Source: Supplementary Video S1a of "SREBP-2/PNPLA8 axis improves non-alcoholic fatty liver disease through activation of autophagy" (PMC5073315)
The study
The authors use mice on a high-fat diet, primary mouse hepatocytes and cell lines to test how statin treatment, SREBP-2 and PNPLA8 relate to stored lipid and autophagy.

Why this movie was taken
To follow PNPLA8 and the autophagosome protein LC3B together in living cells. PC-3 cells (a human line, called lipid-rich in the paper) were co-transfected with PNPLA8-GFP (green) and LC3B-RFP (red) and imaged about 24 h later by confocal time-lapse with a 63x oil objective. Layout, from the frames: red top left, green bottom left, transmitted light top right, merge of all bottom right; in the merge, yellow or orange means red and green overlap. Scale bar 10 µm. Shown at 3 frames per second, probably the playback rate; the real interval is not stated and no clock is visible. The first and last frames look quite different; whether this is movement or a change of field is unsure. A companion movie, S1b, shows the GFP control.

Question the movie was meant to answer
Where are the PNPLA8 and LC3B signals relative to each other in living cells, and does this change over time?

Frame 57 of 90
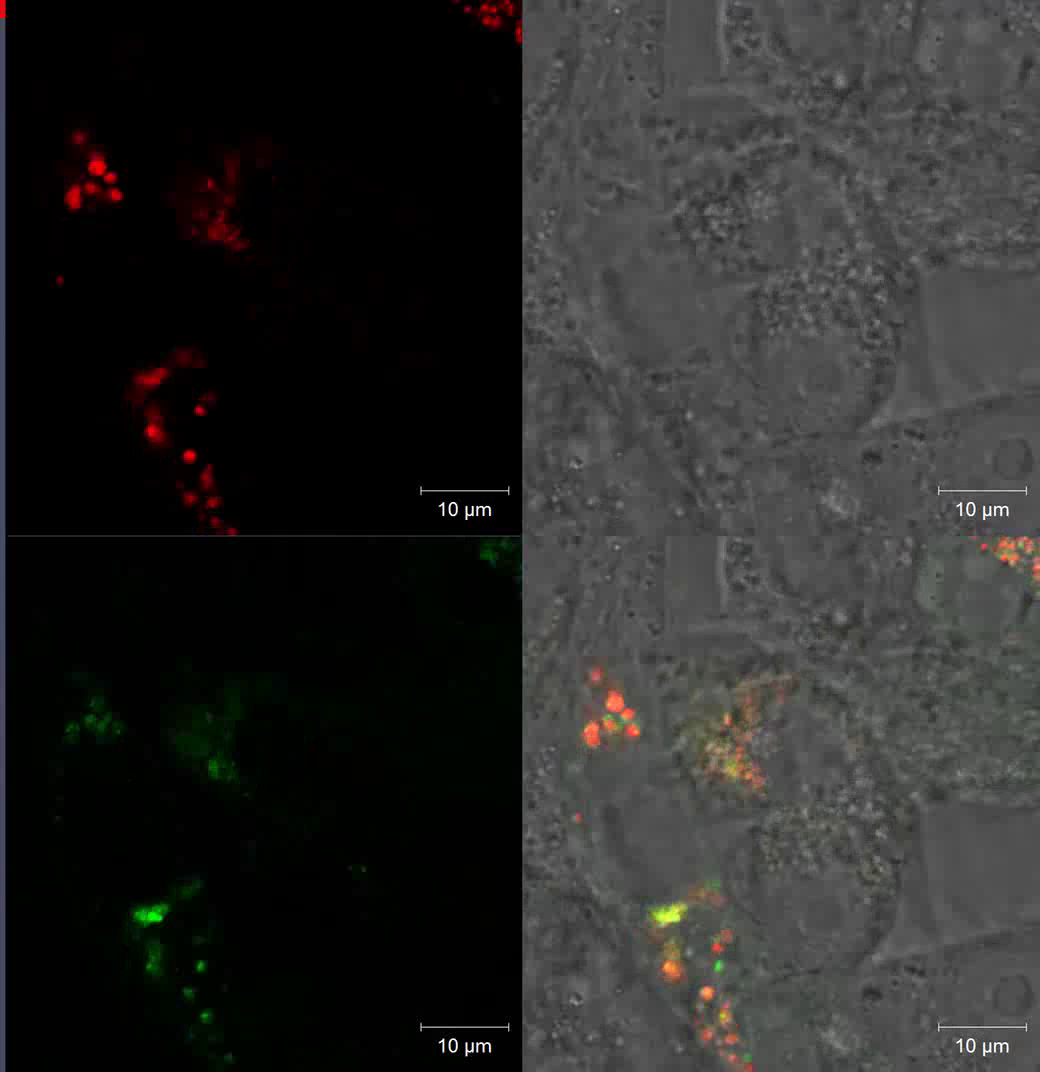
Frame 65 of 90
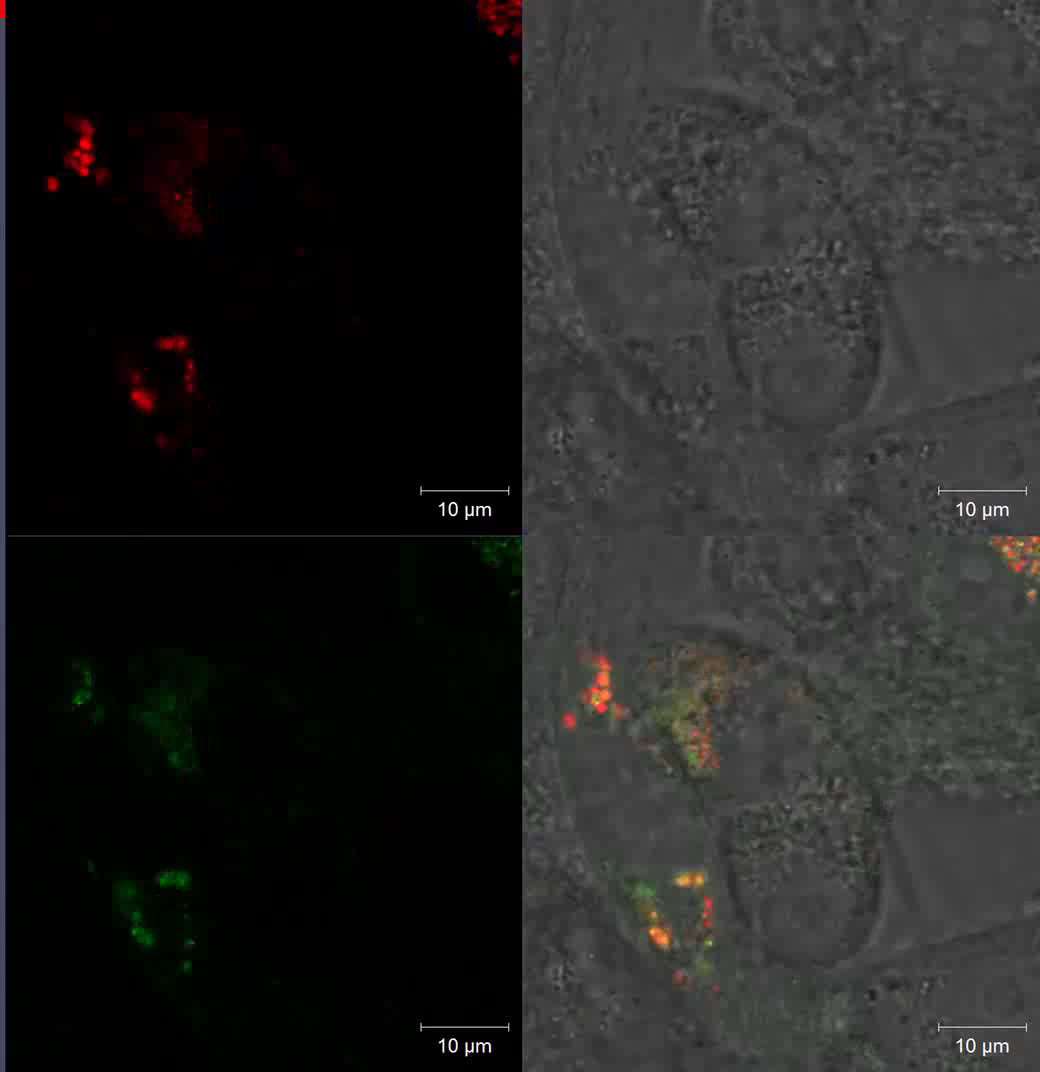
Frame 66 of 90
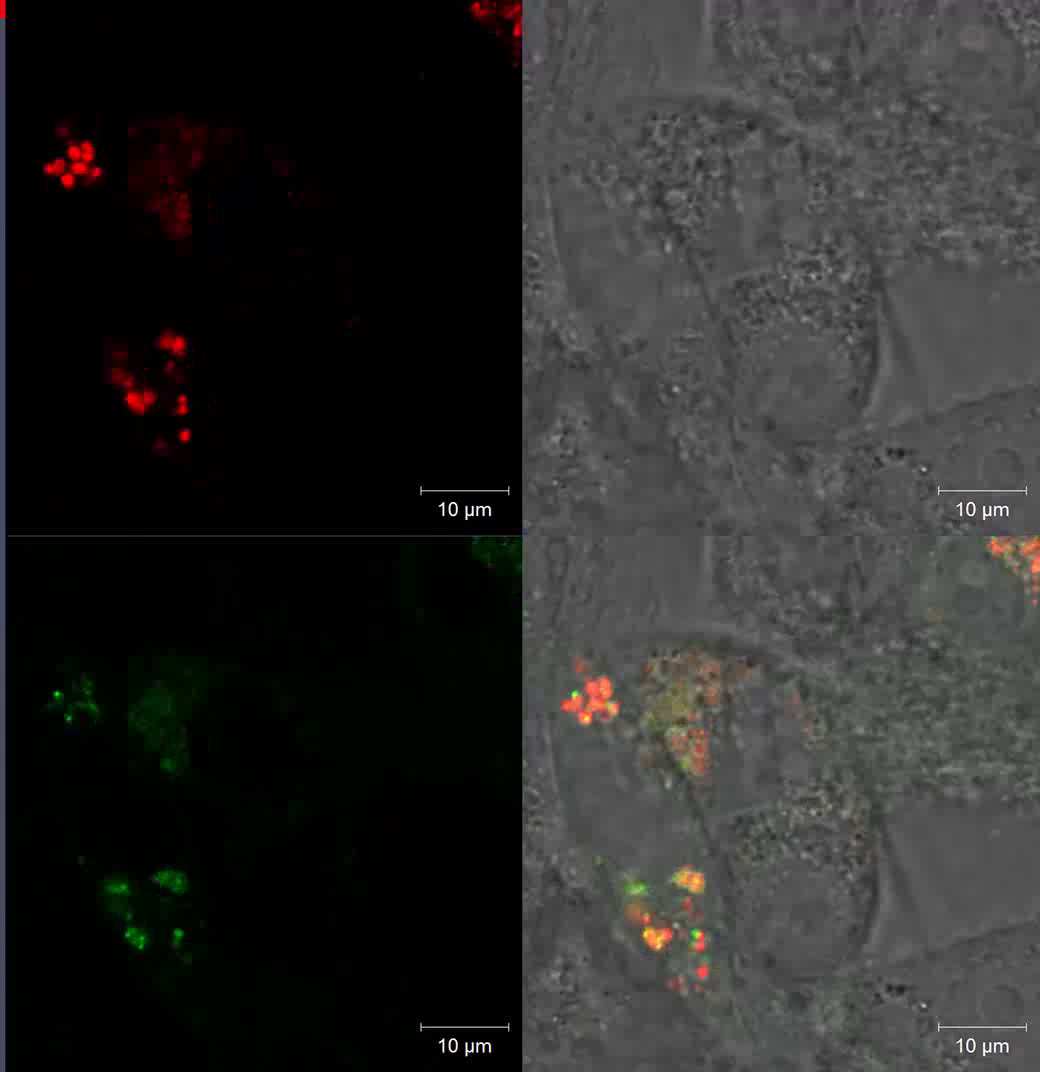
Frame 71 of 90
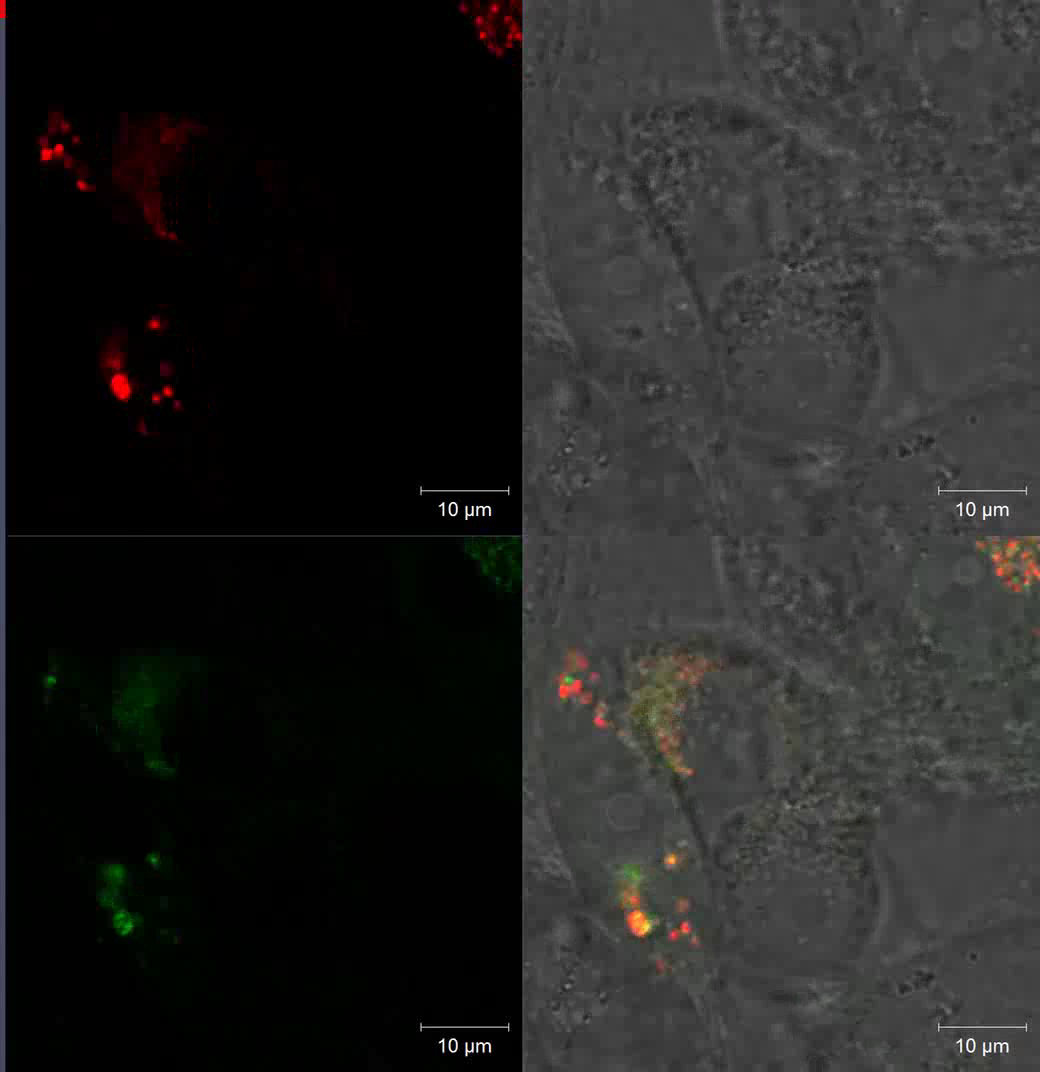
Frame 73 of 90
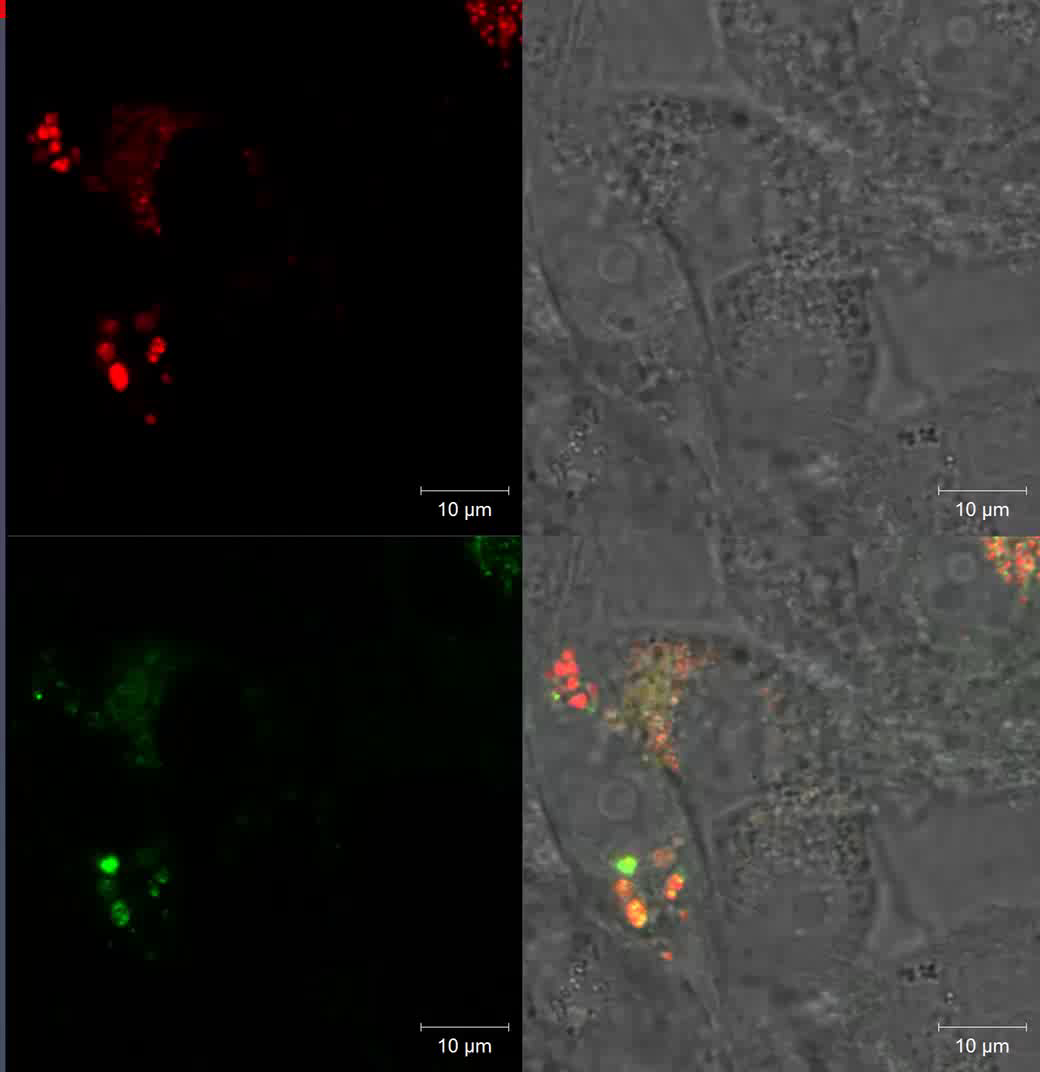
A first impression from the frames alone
Two LC3B populations at opposite ends of one nucleus carry PNPLA8 differently. Frames show: at the upper end LC3B bodies stay mostly LC3B-rich, with PNPLA8 as small foci on or between them (57, 66, 73, 79, 90). At the lower end the large bodies carry broad, overlapping PNPLA8 (64-90). The contrast survives repeated regrouping at both ends, and later frames put both groups inside one outline. Inference: if this is one cell, both groups draw on the same PNPLA8-GFP pool, so expression alone would not explain the difference. The ends may hold different autophagic stages (for example PNPLA8-bearing autophagosomes versus autolysosomes with quenched GFP), different cargo, or different local supplies of PNPLA8 membranes. The background and notes treat association as variable from body to body, not as organised by cell region.

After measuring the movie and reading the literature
PNPLA8 enriched at one end of one cell
In one area that looks like a single living cell, the autophagy-marked (LC3B) bodies below the nucleus carry about two to three times more of the tagged enzyme PNPLA8 than those above it, but the lower group is mixed, only one cell was seen, and the cause is untested.

What cannot be tested here comes first. There is one putative cell, no membrane marker or z-stack, no pH, lysosome or cargo marker, and no LC3B body seen to travel from one end to the other. The cause is therefore open, and nothing below extends beyond that cell.

Autophagosomes are marked by LC3B-RFP and PNPLA8 by GFP. Across frames 57-90 the green/red ratio per LC3B body has a median of 0.12 above the nucleus and 0.30 below, with the lower median higher in 33 of 34 frames; these frames are repeated views of the same bodies. The difference holds for bodies matched between 90 and 260 pixels, with three ways of removing background and without saturated bodies. It also holds in 28 of 34 frames after removing the two largest and all green-dominant lower bodies. In the soluble-GFP control, LC3B bodies carry almost no local green.

Other measurements narrow the claim. The 'foci between bodies' contrast is not supported: green lies on LC3B more often above (0.96) than below (0.83), channel correlation differs in only 23 of 34 frames, and green texture is similar. The smallest bodies barely differ (0.10 versus 0.12), the gap narrows late, and comparing track fragments gives p=0.019, or 0.075 without two green-dominant ones. So PNPLA8-rich bodies cluster below, but the lower end is mixed.

One outline encloses both groups in about frames 62-69, so one cell is likely, about 80%. Two cells would matter, because a neighbour has another green/red balance.

Why they differ is inference. GFP dims in acid, and neutral and acidic LC3 vesicles are known to segregate between cell centre and periphery (PMC8732932). Local PNPLA8 supply is equally possible: green-dominant structures sat below from frame 44. Neither was tested.

The source paper describes transient, dynamic contact. Its Fig. 6f crops come only from the PNPLA8-rich lower group. Its fixed hepatocytes in Figs 5b and 6e already show PNPLA8 concentrated on some perinuclear LC3B, with red-only puncta further out, though this is not described in the passages read. That makes unequal loading by region less surprising.

Verdict: the difference in load is real in 1 of 1 putative cell; the qualitative split is not. If it is one cell, expression alone is unlikely, but stage, cargo and supply stay guesses. It is a modest new example of known autophagosome heterogeneity, useful mainly as a caution about generalising from Fig. 6f.

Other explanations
1. Acidification: PNPLA8-poor upper bodies are acidic with quenched GFP. For: regional segregation of neutral and acidic LC3 vesicles is known (PMC8732932). Against: both groups flank the nucleus, and some compact GFP persists on upper bodies. No pH test. About 20%; it may be the mechanism of the best explanation.
2. Local PNPLA8 supply or cargo: green-dominant structures sit at the lower end from frame 44 (tracks of 1.15 and 1.53), and faint surrounding green is slightly higher there. No cargo test. About 12%, also a possible mechanism.
3. Two overlapping cells with different expression. For: a neighbour's hazy signal has another green/red (0.55-0.80); the corner cell is intermediate (0.21-0.29); surrounding green differs slightly. Against: one outline in frames 62-69. About 20%.
4. Imaging artefact. Shared focus flicker (rho 0.04 and 0.07), saturation and constant channel offset do not explain it, nor does background choice. Red-to-green bleed-through is at most about 0.03, the upper ratio in frame 73. A fixed depth difference between groups remains untested. About 5-10%.

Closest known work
Nearest: PMC8732932 (opened by passages). Tandem-tagged LC3 and alpha-synuclein in HEK293T cells and astrocytes: neutral autophagosomes commoner centrally, acidic ones in the periphery and tips. Same: LC3 bodies of one cell differ in green/red by region. Differs: centre versus periphery, pH sensor on LC3 or synuclein, many cells.
PMC4906411 (opened by passages): cholesterol and ORP1L control autophagosome position and fusion; late vacuoles gather at cell tips under low cholesterol. No PNPLA8.
PMC5073315 (source, opened): PNPLA8-LC3B association; uneven load visible in Figs 5b and 6e, not described.
PMC12864862: abstract only, not opened; perinuclear lysosomes more acidic.
Left as new: a live, measured two- to threefold difference in PNPLA8-GFP load between LC3B groups flanking one nucleus, in one cell. No search hit beyond the source described PNPLA8 on LC3B bodies.

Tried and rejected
- Foci 'between' bodies above versus broad overlap below: not supported by overlap, correlation or texture.
- My earlier reading that a few large bodies carry the whole effect: too strong; 28/34 frames still differ without the two largest and the green-dominant bodies.
- Size alone: rejected for 90-260 px, but bodies under 90 px barely differ.
- Background subtraction, saturation, shared focus flicker, constant offset: not sufficient.
- General GFP trapping: control nearly none, though magnification and expression differ.
- Real time scale: Fig. 6f labels (60-76) are not linear in the matching frames (45-54), so no speeds given.

